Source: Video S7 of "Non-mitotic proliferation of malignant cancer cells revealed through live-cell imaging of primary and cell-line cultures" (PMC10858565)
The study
The authors use live-cell imaging of primary cultures from human brain tumours and of two cancer cell lines, HeLa and A549, to ask how cells behave and divide with and without anti-cancer drugs.

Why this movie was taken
It collects examples from the A549 human lung adenocarcinoma line, in drug-treatment experiments with epirubicin or cisplatin. The text links segment A to epirubicin (180-300 nM), B and C to cisplatin, and E to cisplatin (5-10 µM); the treatment in D is not clearly stated. Transmitted light, described as phase contrast, in grey; no fluorescent marker is mentioned. Five clips, A to E, play one after another, changing at about 1 min 14 s, 1 min 23 s, 1 min 33 s and 1 min 39 s of playback. On-screen titles give the authors' interpretation of each clip. The methods give one image every 5 min at 10X; the real duration of each clip is not stated. Scale bars 20 µm.

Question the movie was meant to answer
How do individual A549 cells change shape, interact with neighbours and divide, if they do, during these experiments?

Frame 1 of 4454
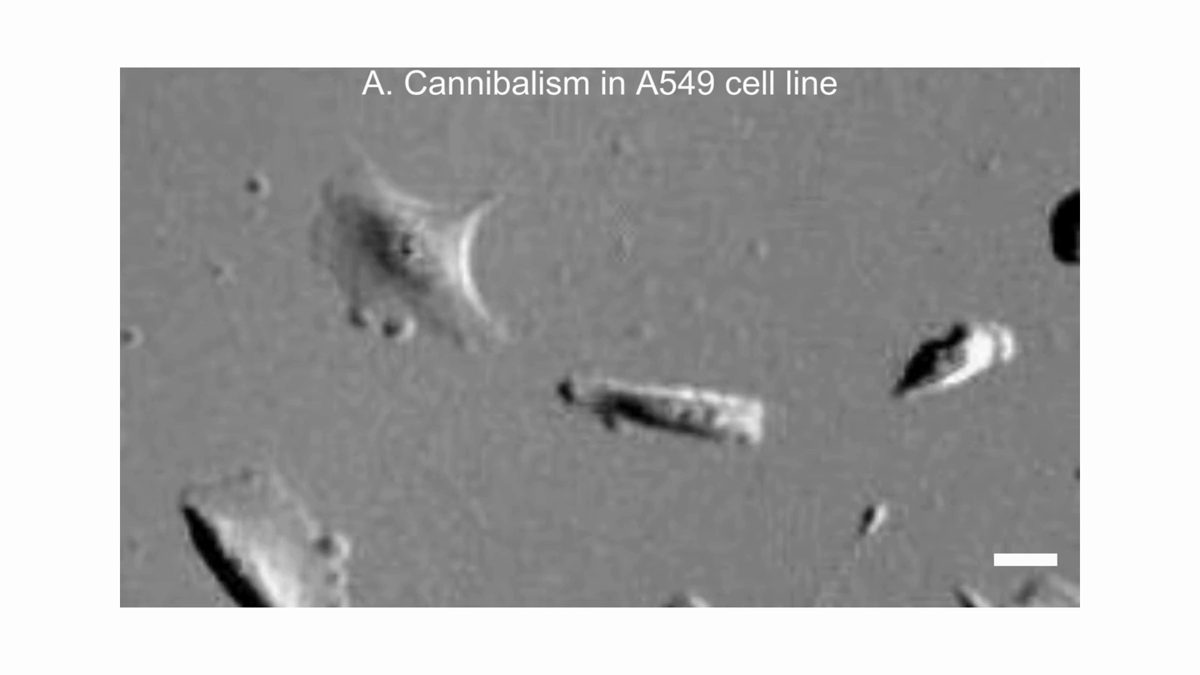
A549 cells are human lung adenocarcinoma cells derived from alveolar epithelium. They anchor to the dish through integrin adhesions, push lamellipodia forward by actin polymerisation, pull with actomyosin, and normally round up to divide. The text links this clip to epirubicin, an anthracycline known to intercalate into DNA and trap topoisomerase II, causing double-strand breaks. A549 cells keep functional p53, so in other work such damage often brings arrest, enlargement and flattening, or death. The clip asks how damaged cells treat their neighbours; its title says "cannibalism", the engulfment of one cell by another, but that is the authors' reading and nothing here shows it yet.

At the start the cells are sparse and separate, with few contacts, and each holds a different shape. One is flattened to roughly 50-60 µm, its concave edge strung between two pointed corners, as expected of a contractile cortex pulling between adhesions. Its nearest neighbour is narrow and elongated, and another is compact and tapered, its strong shading suggesting a thicker, less spread body. A fourth fans out a thin margin that is probably a lamellipodium. Small round bodies lie on or near some cells; they could be blebs, fragments of dead cells or debris. No cell in view is clearly in mitosis.

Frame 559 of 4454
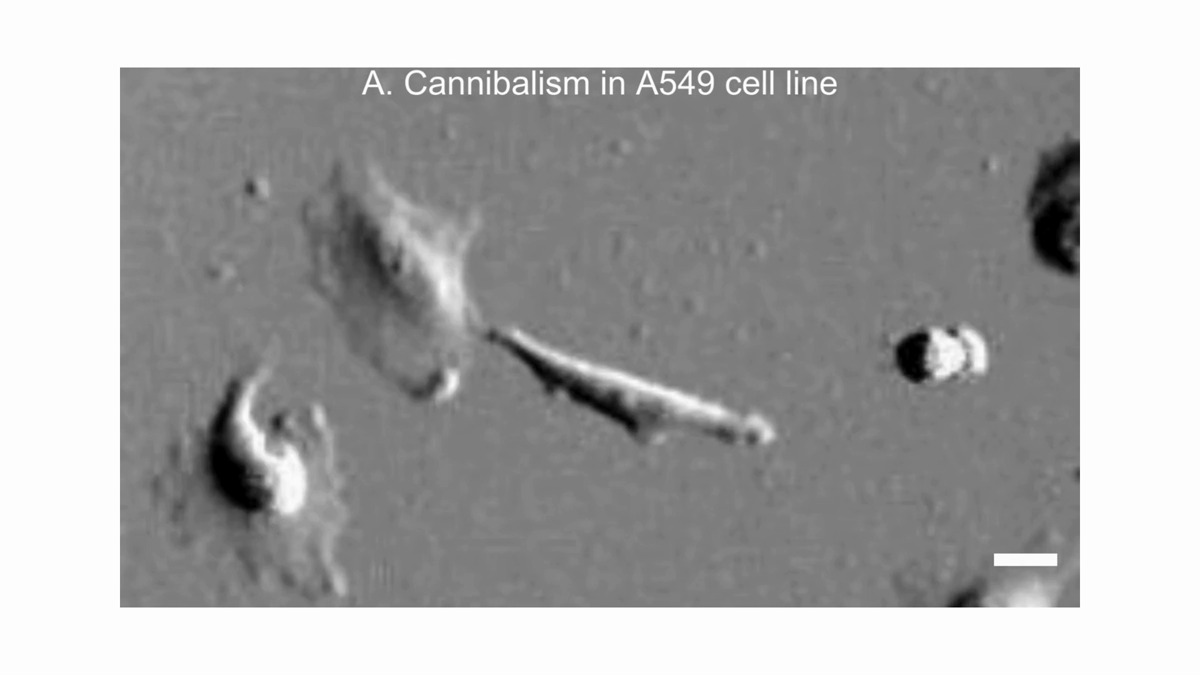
The A549 cells are migrating and probing one another, but none has yet taken in a neighbour. The narrow cell meets a corner of the large flat cell, presses against it as a short spindle, then stretches out again with its tip still beside that corner. The boundary stays visible and the cells look separated at times, so this is probably transient adhesion rather than engulfment. A compact cell, probably the one that began farther away, rounds up, touches the spindle's other end, elongates, then withdraws and rounds again, which argues for reversible actomyosin contraction and adhesion turnover.

The flat cell barely travels; it withdraws its taut corners and spreads a new ruffled margin. The fan-shaped cell crawls toward it, and late in the interval its body gathers into a thick crescent above a thin skirt. That could be contraction over a remaining lamella, early rounding or death, or one cell lying on another; shape alone cannot decide.

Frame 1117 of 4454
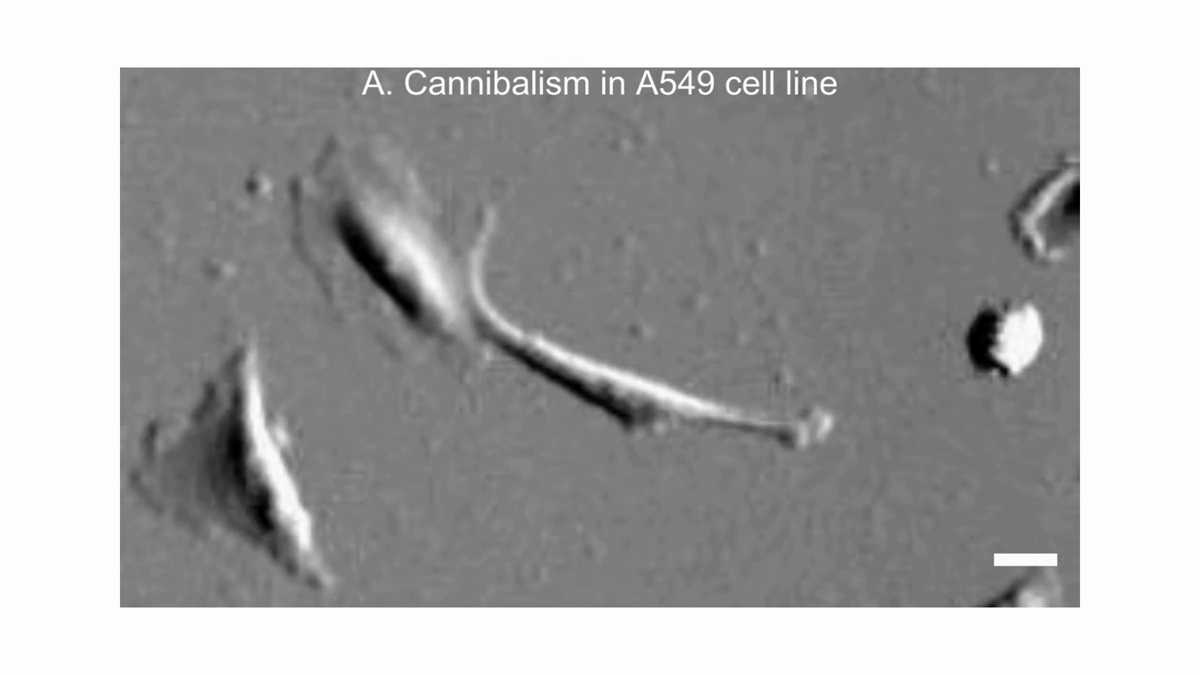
The narrow A549 cell is keeping hold of its large flat neighbour and beginning to reach along it, but neither has engulfed the other. Its near tip stays beside the same corner, sometimes with a visible gap, until late in the interval, when a thin, curved process about 45 µm long appears along the flat cell's flank. This is probably an actin-driven protrusion guided by the neighbour's edge, though a retraction fibre is possible. The opposite end thins and lengthens behind a small knob.

The flat cell first draws its body into a taper toward this contact, then gathers it into a thick oblong while thin lamella remains around it, suggesting contraction without detachment.

The fan-shaped cell respreads from its crescent into a triangle with a taut edge, briefly thickens, then flattens again. That favours reversible contraction over the death or mitotic rounding considered earlier. The compact cell briefly tapers but ends rounded and knobbly; blebbing is plausible, death unproven.

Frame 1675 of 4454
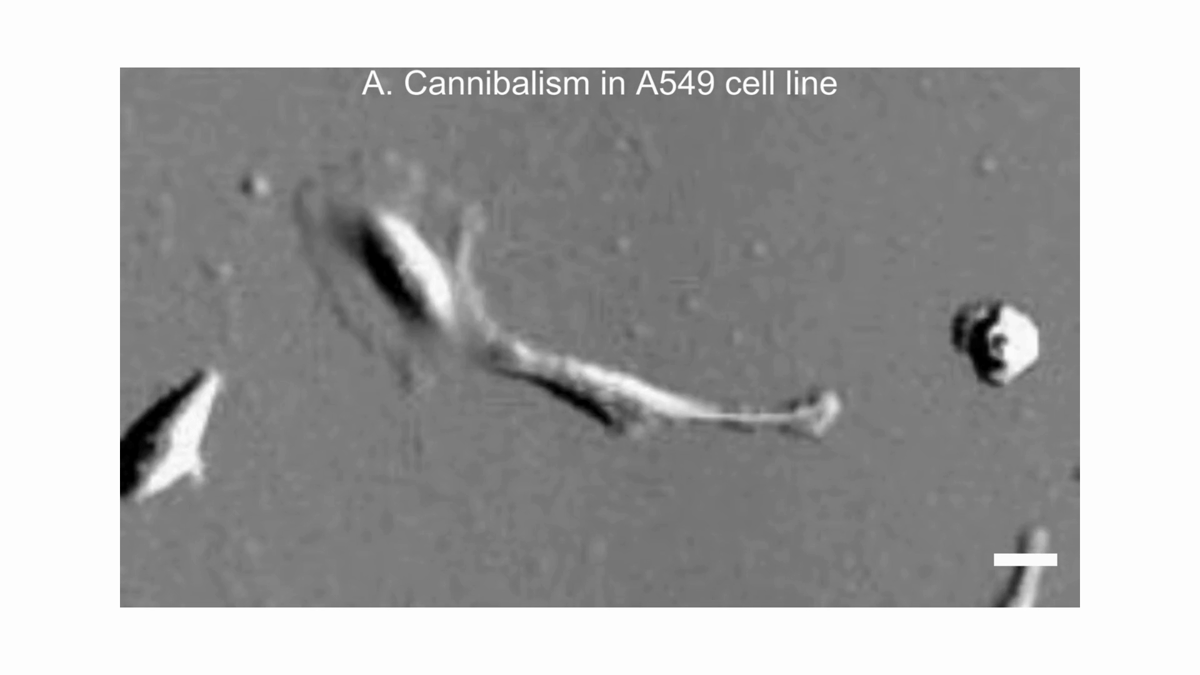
The narrow A549 cell is maintaining a durable hold on its large flat neighbour, still without engulfing it or being engulfed. Its curved process along the neighbour's flank persists, straightening, curling again and widening near its tip, which favours a live, actin-supported protrusion over a passive retraction fibre. The opposite end stays planted as a small fanned foot on a thin tether, so the cell is probably stretched between two adhesions.

The flat cell repeatedly reshapes its body within a broad lamella: the oblong flattens and shifts toward the contact, at one point making the boundary hard to see, then gathers again. This reversal argues against fusion or uptake and fits cycles of contraction and respreading.

The fan-shaped cell withdraws its lamella, frees its long trailing corner and becomes a thick, tapered body moving away from the flat cell. A faint strand beyond its tip is probably a retraction fibre. The compact cell remains rounded and develops a side bulge, consistent with blebbing; without division or collapse, mitotic arrest and early death both remain possible.

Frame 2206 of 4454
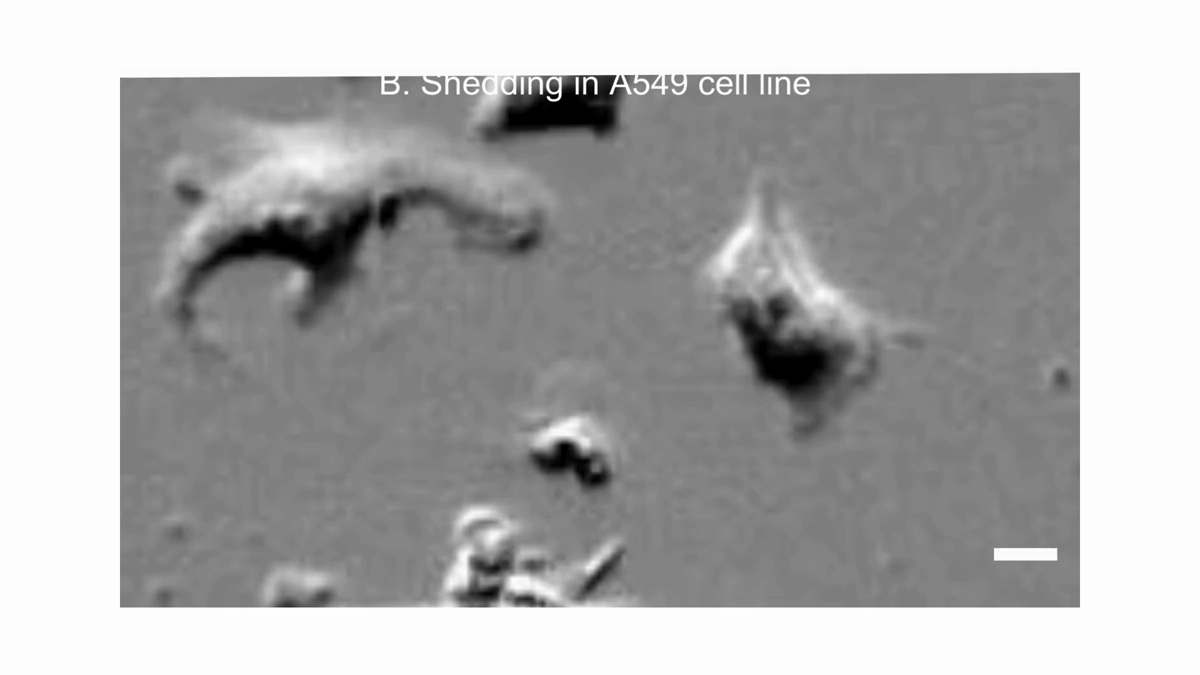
The narrow A549 cell is moving its body onto its large flat neighbour, and the boundary between them is disappearing. First its curved process shortens and thickens. Then the body slides toward the contact and merges in outline with the flat cell, leaving a long, thin tail to the planted foot. Probably actomyosin pulls the body forward while that rear adhesion fails to release. Meanwhile the flat cell's thick oblong spreads into a broad, granular sheet. Uptake or fusion, which I earlier discounted, is now more plausible, but crawling over or under the neighbour fits equally well: the tail is still outside and no vacuole with an enclosed cell is visible. The compact cell stays rounded without dividing.

The movie now turns to other cells, linked to cisplatin, which crosslinks DNA. One arched cell, or two touching at a notch, spans about 120 µm; another is drawn to taut points. Small, knobbly bodies nearby may be remains of dead cells, but no shedding has been seen yet.

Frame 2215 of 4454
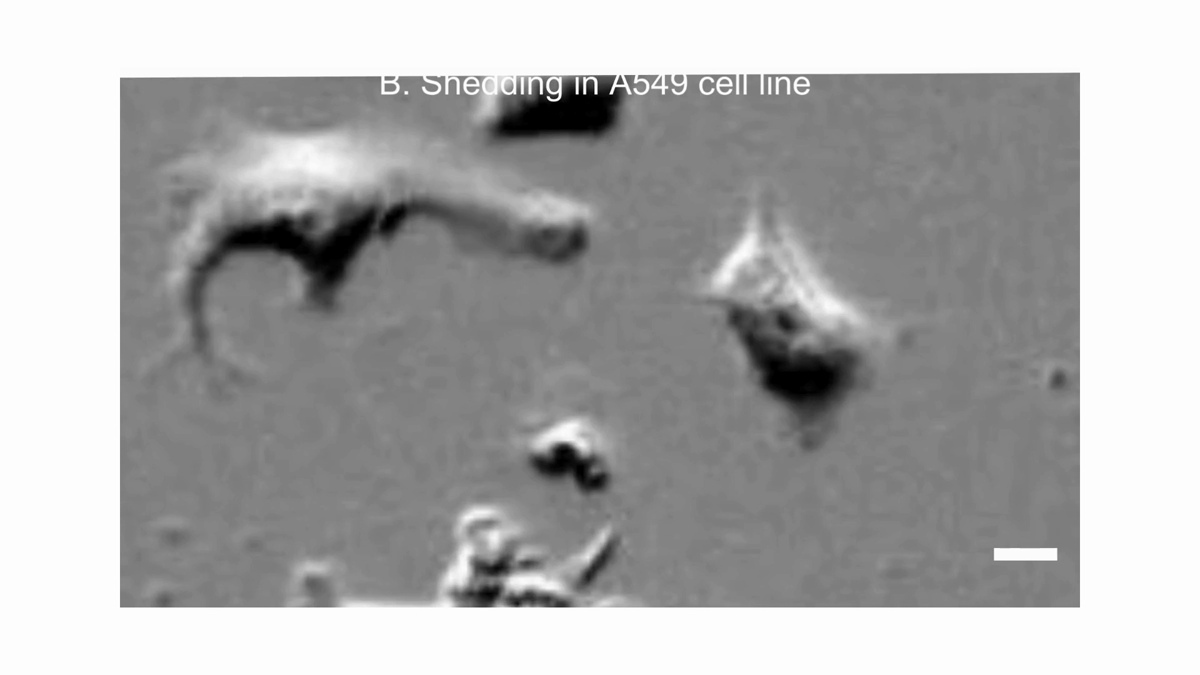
The arched A549 cell is shifting its weight toward one end while its other end trails. Its leading arm advances about 13 µm and ends in a thicker, blunt tip, probably pushed by actin polymerisation. The opposite margin draws inward and leaves a thin, curved leg, as expected when actomyosin pulls against an adhesion that has not let go. The notch is now less distinct and the outline almost continuous, so one polarised cell looks somewhat more likely than two in contact, though a hidden boundary remains possible.

The taut cell stays put but remodels its edge. It withdraws a rounded side lobe, extends or exposes a fine spike on the opposite flank, and lengthens its lower point slightly. A speck beyond the withdrawn side could be the remnant of a retraction fibre, but I cannot see it pinch off, so this is not yet evidence of shedding. The small knobbly body nearby hardly changes, consistent with dead remains. No cell rounds up or divides.

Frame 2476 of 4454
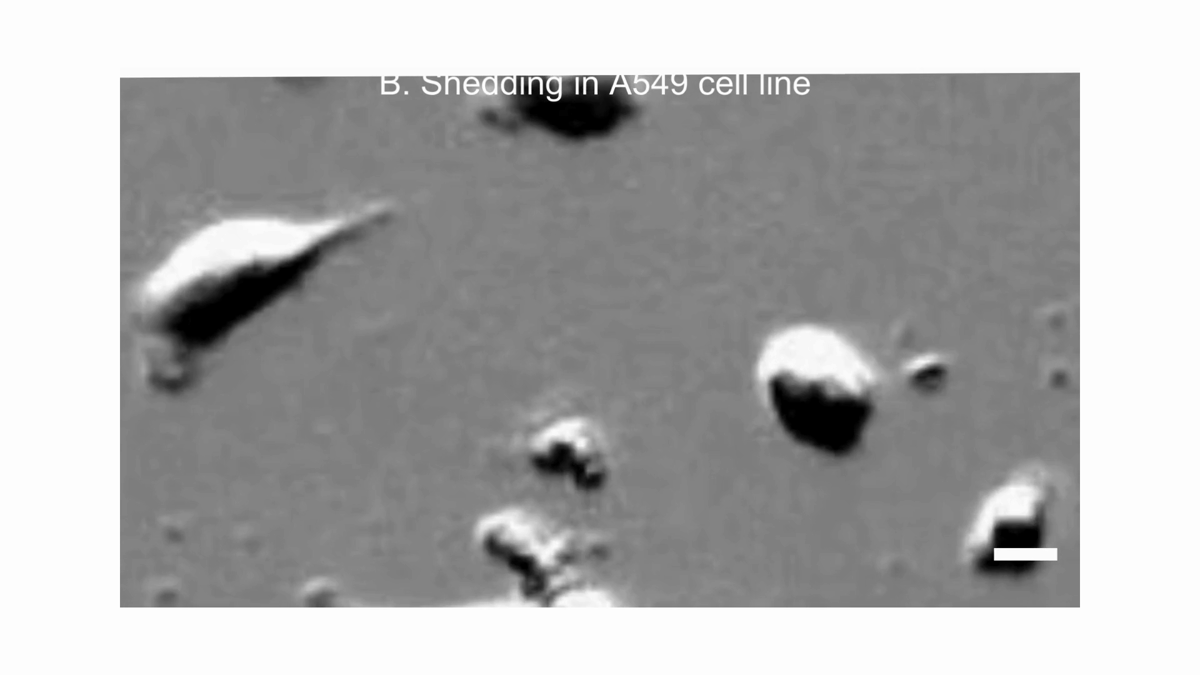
The arched A549 cell is pulling apart into two bodies, the first clear separation in this clip. Its leading arm crawls on while the rear mass stays put, so the middle is drawn into a thread more than 100 µm long, ending in a fan that touches the formerly taut cell. The thread then parts from the far piece, and a remnant trails briefly from the rear. The far piece becomes a free spindle, slides along the neighbour, contracts into a rounded body nearly 30 µm across and moves away, while the rear retracts to a tapered body with a pointed tail.

Traction at two opposed ends probably caused this. The notch that hinted at two cells held a small body, about 12 µm wide, which rides along the thread as a bead and reaches the rear of the far piece. The departing piece could be a shed fragment, since cytoplasts without nuclei can crawl in other cells. Its size also fits a whole cell, perhaps a daughter still joined by a bridge.

The taut cell withdraws its points and rounds before the fan covers its edge, flattens into an oblong beneath the spindle, then rounds again with a brief ruffle. This reversal favours changing adhesion and contraction over death, and it does not divide. A small body of the bead's size is left between the two when the spindle contracts. It is most simply the bead released from the spindle's rear, although the hand-over is hidden for a moment where the outlines meet.

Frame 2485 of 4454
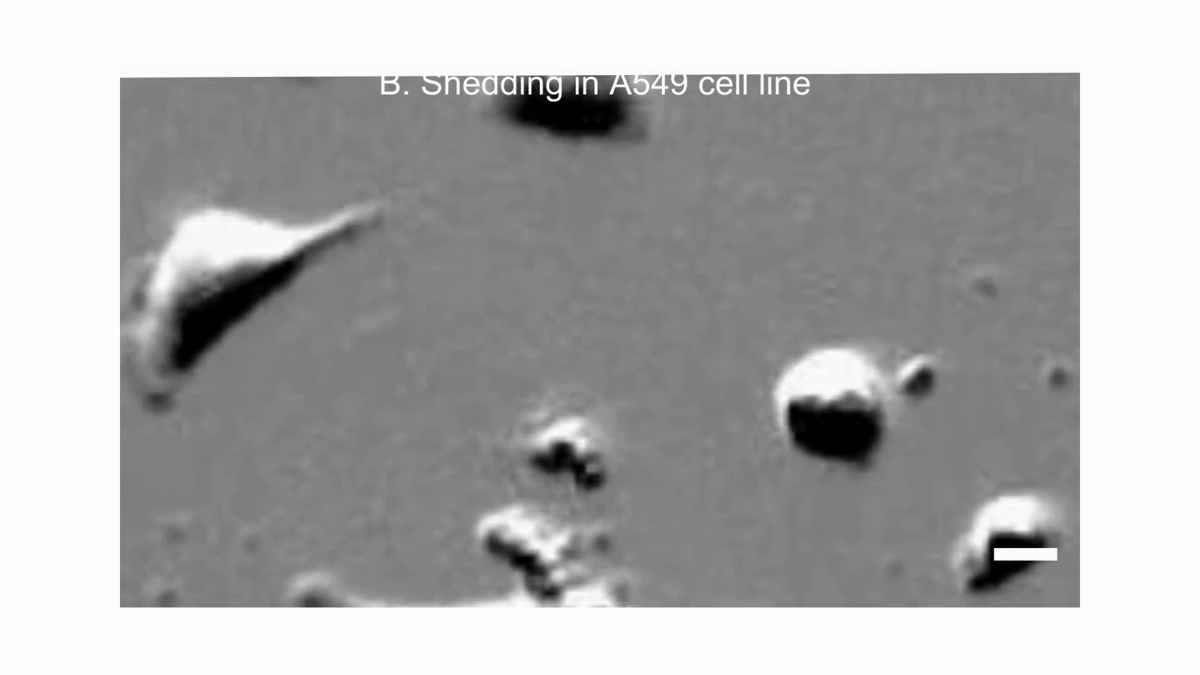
The formerly taut A549 cell regains the round outline it had already reached before a brief shoulder formed, probably because cortical actomyosin tension outweighs its weakened adhesions. It becomes almost spherical again, about 35 µm across, and the shoulder that pointed toward the small body disappears. The cell also shifts several micrometres, so it is probably held only loosely. No furrow or large bleb appears. Mitotic entry, drug-induced de-adhesion and early death all remain possible, though the repeated reshaping fits de-adhesion best.

The small body, about 10 µm long, turns slightly and the gap narrows, mostly because the rounded cell moves toward it. Since it first appeared at the rear of the departing spindle, the rounded cell is probably its neighbour rather than its source, and shedding from the rounded cell is still not shown.

The rear piece of the former arched cell stays alive and polarised: it spreads a thin margin opposite its pointed tail, probably by actin polymerisation, while the tail shortens only slightly. The knobbly bodies between the cells barely change, consistent with dead remains.

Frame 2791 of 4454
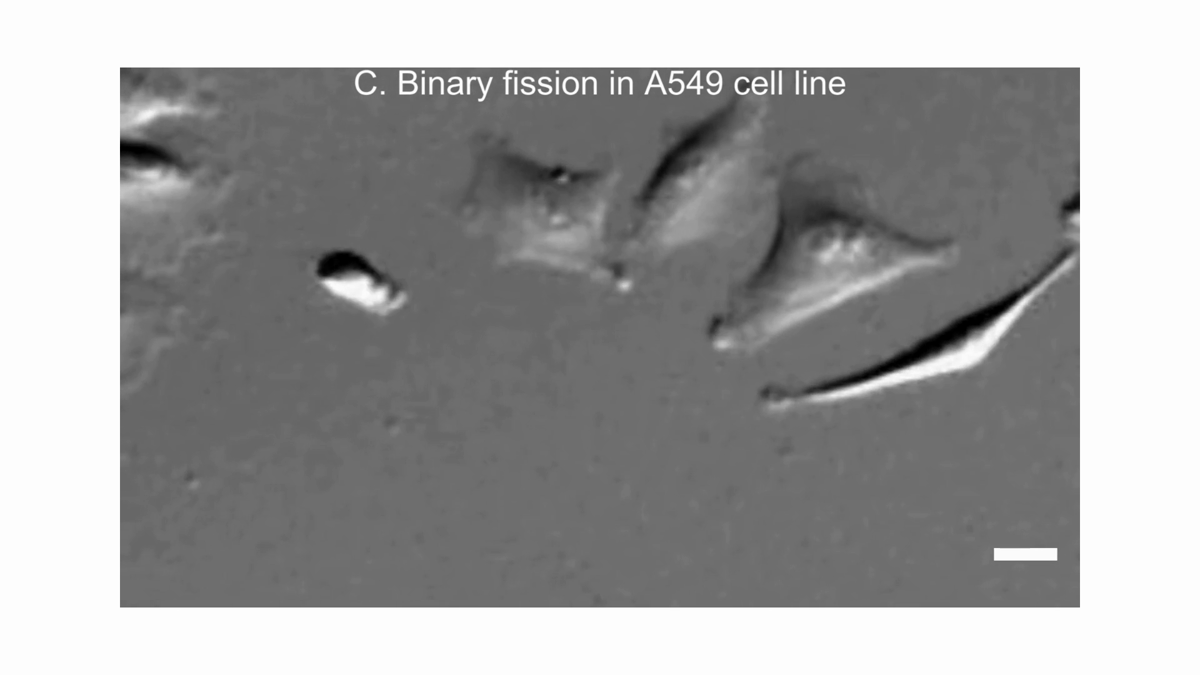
Two A549 separations unfold in the new clip, linked to cisplatin. A spread cell with a thick centre rounds into a single sphere, soon becomes two compact, refractile bodies side by side, and these flatten into a fan and a spindle and keep spreading. That sequence fits ordinary mitosis and cytokinesis, though chromosomes and furrow ingression are not resolved. If so, this cell escaped the arrest that cisplatin's DNA crosslinks often impose.

Below it, a cell that begins with one continuous outline, a broad arm reaching from a three-pointed body, is drawn into two without rounding. The arm's far end ruffles, gathers into a thick elongated body and crawls away, and the broad arm between narrows to a strand. The strand stretches to roughly 150 µm. The three-pointed piece lets go of its side arm and becomes a taut spindle while the strand still holds; only then does the strand fade and part, so the strand was probably carrying tension. The departed piece draws in its tail, crawls to other cells, reverses and returns as a compact body; it stays at least partly in view, so it is almost certainly the same one.

Traction is probably tearing one cell, the likely sense of the title's "binary fission". A broad continuous start fits a narrow late bridge between daughters less well, but a binucleate cell or earlier incomplete cytokinesis could look the same, and nuclei cannot be followed into both pieces.

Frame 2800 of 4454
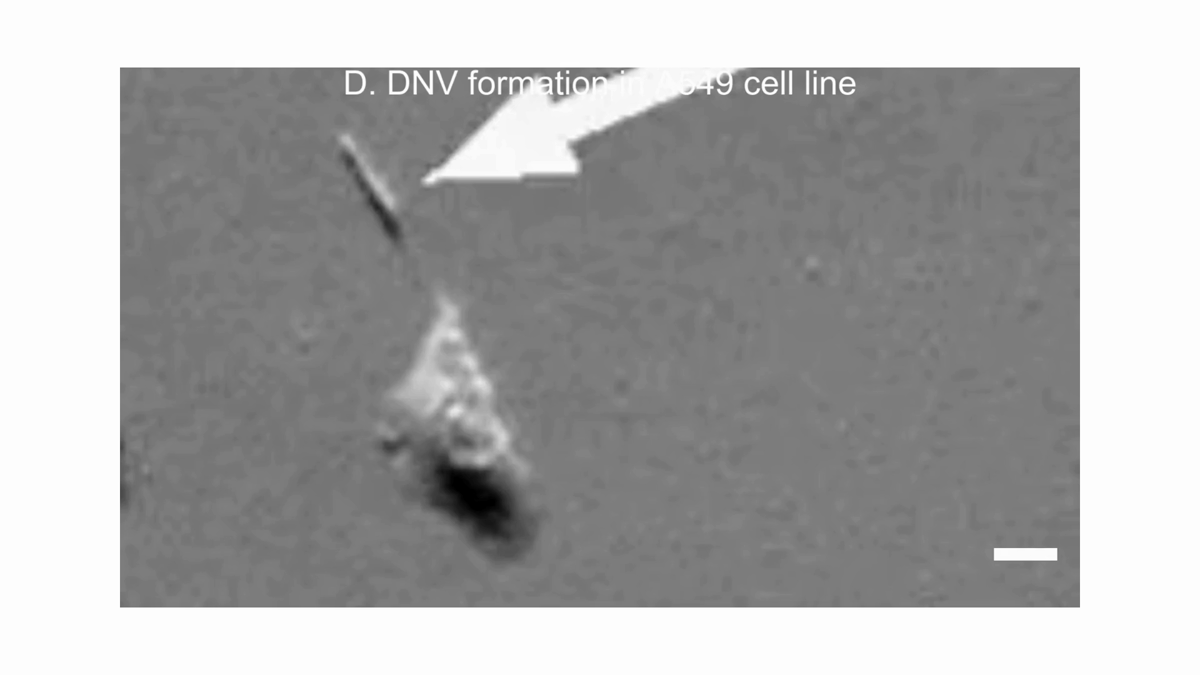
A new A549 cell is now in view, polarised along one axis and tapering toward a separate, straight rod that the authors mark with an arrow. The cell is about 85 µm long, with a narrow tip at one end, a granular, lumpy body and a thick, strongly shaded opposite end. The lumps could be vesicles, surface blebs or folds, any of which might accompany stress, but the treatment here is not clearly stated.

The rod, nearly 40 µm long, lies about 20 µm beyond the tip and almost in line with it. That alignment suggests a stretched process or a piece the cell has left behind, perhaps still joined by a strand too thin to resolve. A separate slender cell is also possible. The title's "DNV formation" is the authors' reading; no release has been seen yet, nor any nucleus in the rod. The binary-fission clip ended with its nuclei unresolved, so that question stays open.

